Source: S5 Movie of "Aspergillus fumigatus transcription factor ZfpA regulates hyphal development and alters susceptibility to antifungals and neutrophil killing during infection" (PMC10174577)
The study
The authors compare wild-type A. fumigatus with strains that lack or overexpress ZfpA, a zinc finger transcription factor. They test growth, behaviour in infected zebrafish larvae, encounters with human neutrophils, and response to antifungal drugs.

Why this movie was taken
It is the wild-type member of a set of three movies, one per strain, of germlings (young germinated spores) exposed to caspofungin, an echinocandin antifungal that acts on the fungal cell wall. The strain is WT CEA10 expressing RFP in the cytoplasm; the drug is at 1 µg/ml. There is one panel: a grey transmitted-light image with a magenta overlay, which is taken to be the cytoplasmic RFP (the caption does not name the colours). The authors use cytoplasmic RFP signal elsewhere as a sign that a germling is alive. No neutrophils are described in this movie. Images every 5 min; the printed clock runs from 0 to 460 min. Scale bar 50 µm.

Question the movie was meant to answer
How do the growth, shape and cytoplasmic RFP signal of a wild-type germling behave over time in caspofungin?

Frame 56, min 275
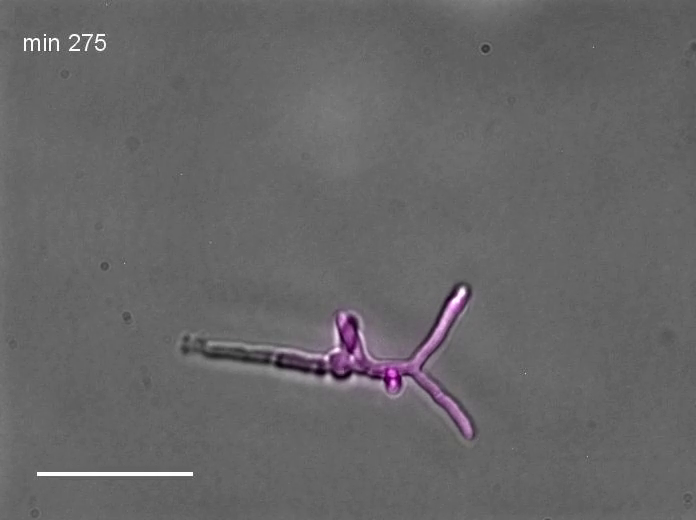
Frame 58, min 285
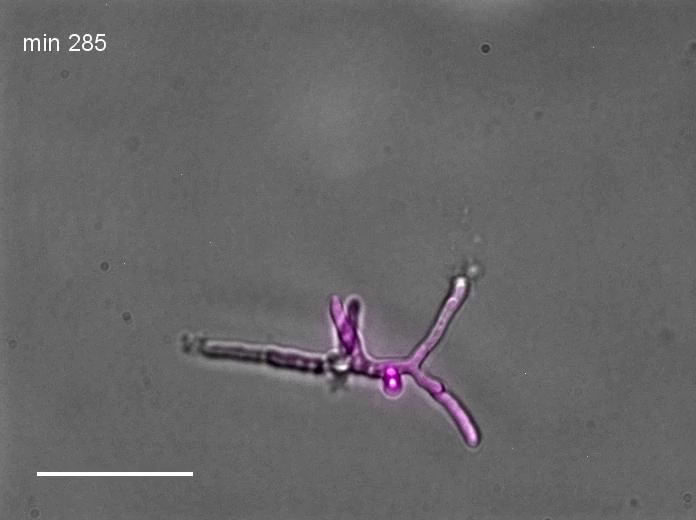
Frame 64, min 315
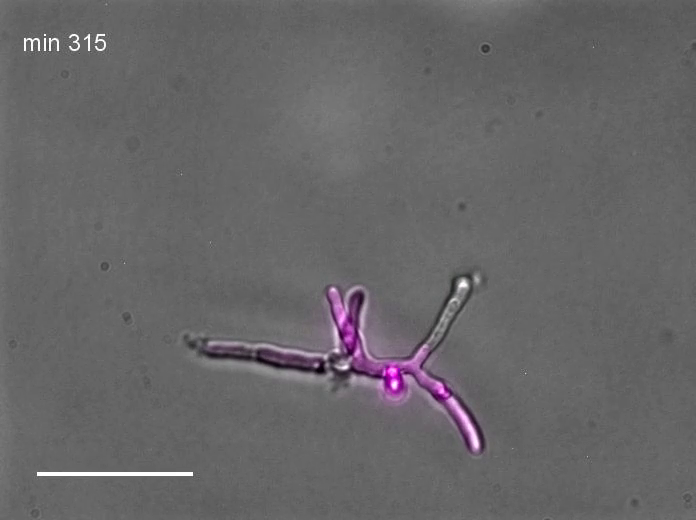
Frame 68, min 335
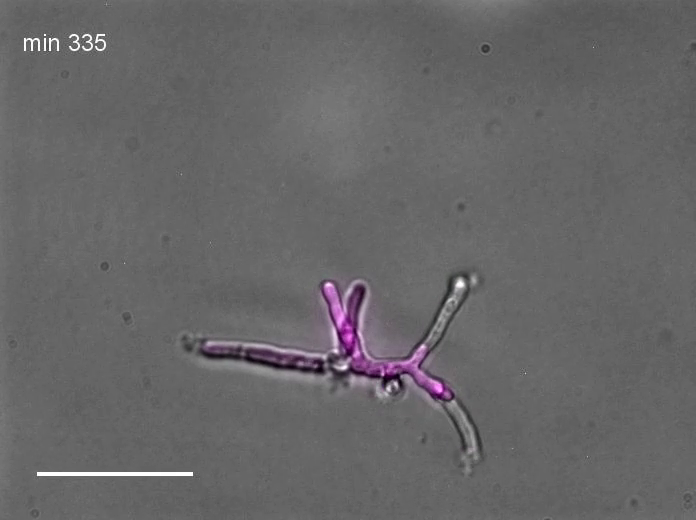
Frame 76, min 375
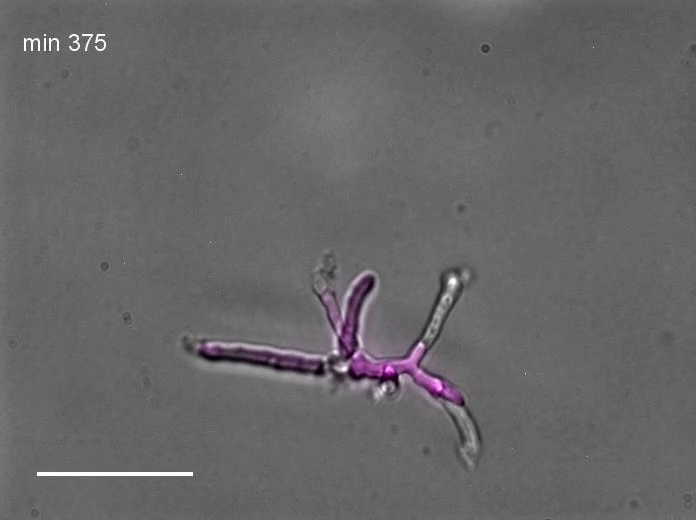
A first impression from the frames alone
A pale gap travels outward with RFP on both sides, then vanishes. Seen: the boundary jumps about 3 µm outward between 280 and 285, then a pale gap moves several more µm outward while RFP is already present beyond it. The gap closes by about 350. Inference: a simple new tip growing inside a dead wall should have its leading RFP front behind the gap, not signal on both sides. Alternatives are a thin tube bridging the gap, a displaced septal plug or membrane pushed like a piston, or two separate cytoplasmic bodies that meet and fuse. Fusion inside an old wall would be notable.

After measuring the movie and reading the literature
Burst fungal tube refills beyond a moving gap
In one arm of one young mould burst by an antifungal drug, red cytoplasmic signal returned near the far end while a pale gap between it and the surviving part slid about 8 µm outward and faded.

What cannot be tested here comes first: there is no membrane or septum marker, frames are 5 min apart and colour is compressed. Resealing, the source of the returning RFP and fusion are therefore untested.

Caspofungin weakens growing tips, and A. fumigatus tips often burst. The left germ tube bursts between 260 and 265 min and goes grey, while a basal stretch keeps its RFP. As the shell turns magenta again, the reader's description holds, in one tube. With the basal septum and old tip fixed, a pale bar jumps 3.2 µm outward between 280 and 285 min, then moves at about 0.14 µm/min to 13.9 µm from the old tip at 350 min. RFP lies beyond it: 0 before 285, about 12 by 300, over 20 near the tip by 330. The bar fades by about 350; the RFP dip outlasts it.

The pattern occurs in 1 of 5 lysed-shell fronts measured. Two others in this movie and one in the ΔzfpA movie carry no RFP ahead. The fifth, also ΔzfpA, refills abruptly at frames 90-91 without a moving gap; it ends brighter than its neighbour had been, so the source is unclear.

Is the gap a true break? With blur measured on other fronts, 285-310 min allows an empty gap of 2-4 µm and later frames favour weak continuous RFP. A sharper blur favours a strand earlier and a broader one weakens the case.

A single blunt tip filling the shell does not explain distal RFP. I favour recovery of the lysed compartment with slow full-width refilling behind (about 0.5). Several results limit this. The supposed thin residual body is hardly distinct, since the healthy tube has a similar profile. After 300 min the distal sum rises only about 21% while the pool shortens, so compression could supply much of the brightening. A thin leading hypha is not excluded by speed. The bar's jump coincides with spore-body lysis, but once only.

The source paper notes only loss of RFP with lysis, and Fig 7 has end-point images. Recovery of this kind is published: PMC12884456 reports return of fluorescence and turgor in 33 of 81 lysed tips, some with a fluorescent signal outside the apex; a similar blob appears here at frames 77-82. What remains new is a moving gap in one tube, not found in the passages read. It is a real but modest detail of a known recovery.

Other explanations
Thin intrahyphal hypha or strand leading a wide shoulder (about 0.25). For: RFP across the gap is favoured from 315 min. Against: filling about 15 µm within at most 20 min is fast compared with this tube's earlier growth (roughly 0.2 µm/min, read off the a check kymograph). But some S6 hyphae grow near 1 µm/min by eye, so speed alone does not exclude it. Overlaps with the best explanation.

Two separate cytoplasmic bodies that meet and fuse (about 0.15). For: frames 58-63 allow an empty gap at sigma 6. Against: they prefer a strand at sigma 4; no fusion event is resolved; the dip in RFP persists after the bar fades.

Piston compressing a distal pool (a real contributor, about 0.3 as a part of any account). For: from frame 61 to 72 the distal sum changes only from 613 to 744 (about +21%), while the pool shortens and its peak rises from 13 to 30. Against: the first rise from 311-357 (frames 58-60) to 613 is not compression, though the coding refresh may explain it.

Intact septum moving: unlikely; septa are anchored to the wall (established knowledge).

Drift, bleed or codec artefact for the whole event: below 0.05, given fixed landmarks and zero RFP well beyond the other fronts.

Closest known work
Nearest, opened: PMC12884456 (J Microsc 2025; passages). Resuscitative growth in 33/81 lysed A. fumigatus tips in caspofungin: cytosolic fluorescence and turgor return in the lysed compartment without a new intrahyphal hypha; 10/33 have a fluorescent signal outside the apex. Same: species, drug, refilling, fluorescent body outside the tip (ours at frames 77-82). Left as new: only the outward-moving pale gap and RFP beyond it, in one tube. Its figures and movies were not viewed and may show the same.

PMC4576100 (opened, passages): intrahyphal hyphae inside lysed hyphae in caspofungin; no moving gap in those passages.

PMC3334906 (opened, passages): no regrowth of lysed tips seen.

PMC11069582 (opened, passages): plugged septa, intrahyphal hyphae.

PMC13321839 (opened by search terms; only references returned).

PMC5610538 (Moreno-Velasquez 2017, regenerative intrahyphal growth): could not be opened; known only through citations.

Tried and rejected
Drift: rejected for the bar by fixed septum and old-tip landmarks; whole-background registration was noisy. Colour bleed or dead-wall glow: rejected beyond a few µm, since other shells read about 0.

Results against my reading: the narrow residual body is not distinct from ordinary tube optics. Distal RFP after frame 61 is near conserved, so compression is not ruled out; an earlier draft used frame 62 (492) as baseline, which overstated the rise. The gap/strand result depends on the assumed blur. Four of five fronts lack the pattern. The refilled S6 stretch is brighter (78-127) than its neighbour was before (about 62-73), so simple transfer from that neighbour is not enough.

Early crops missed the tube and were discarded.

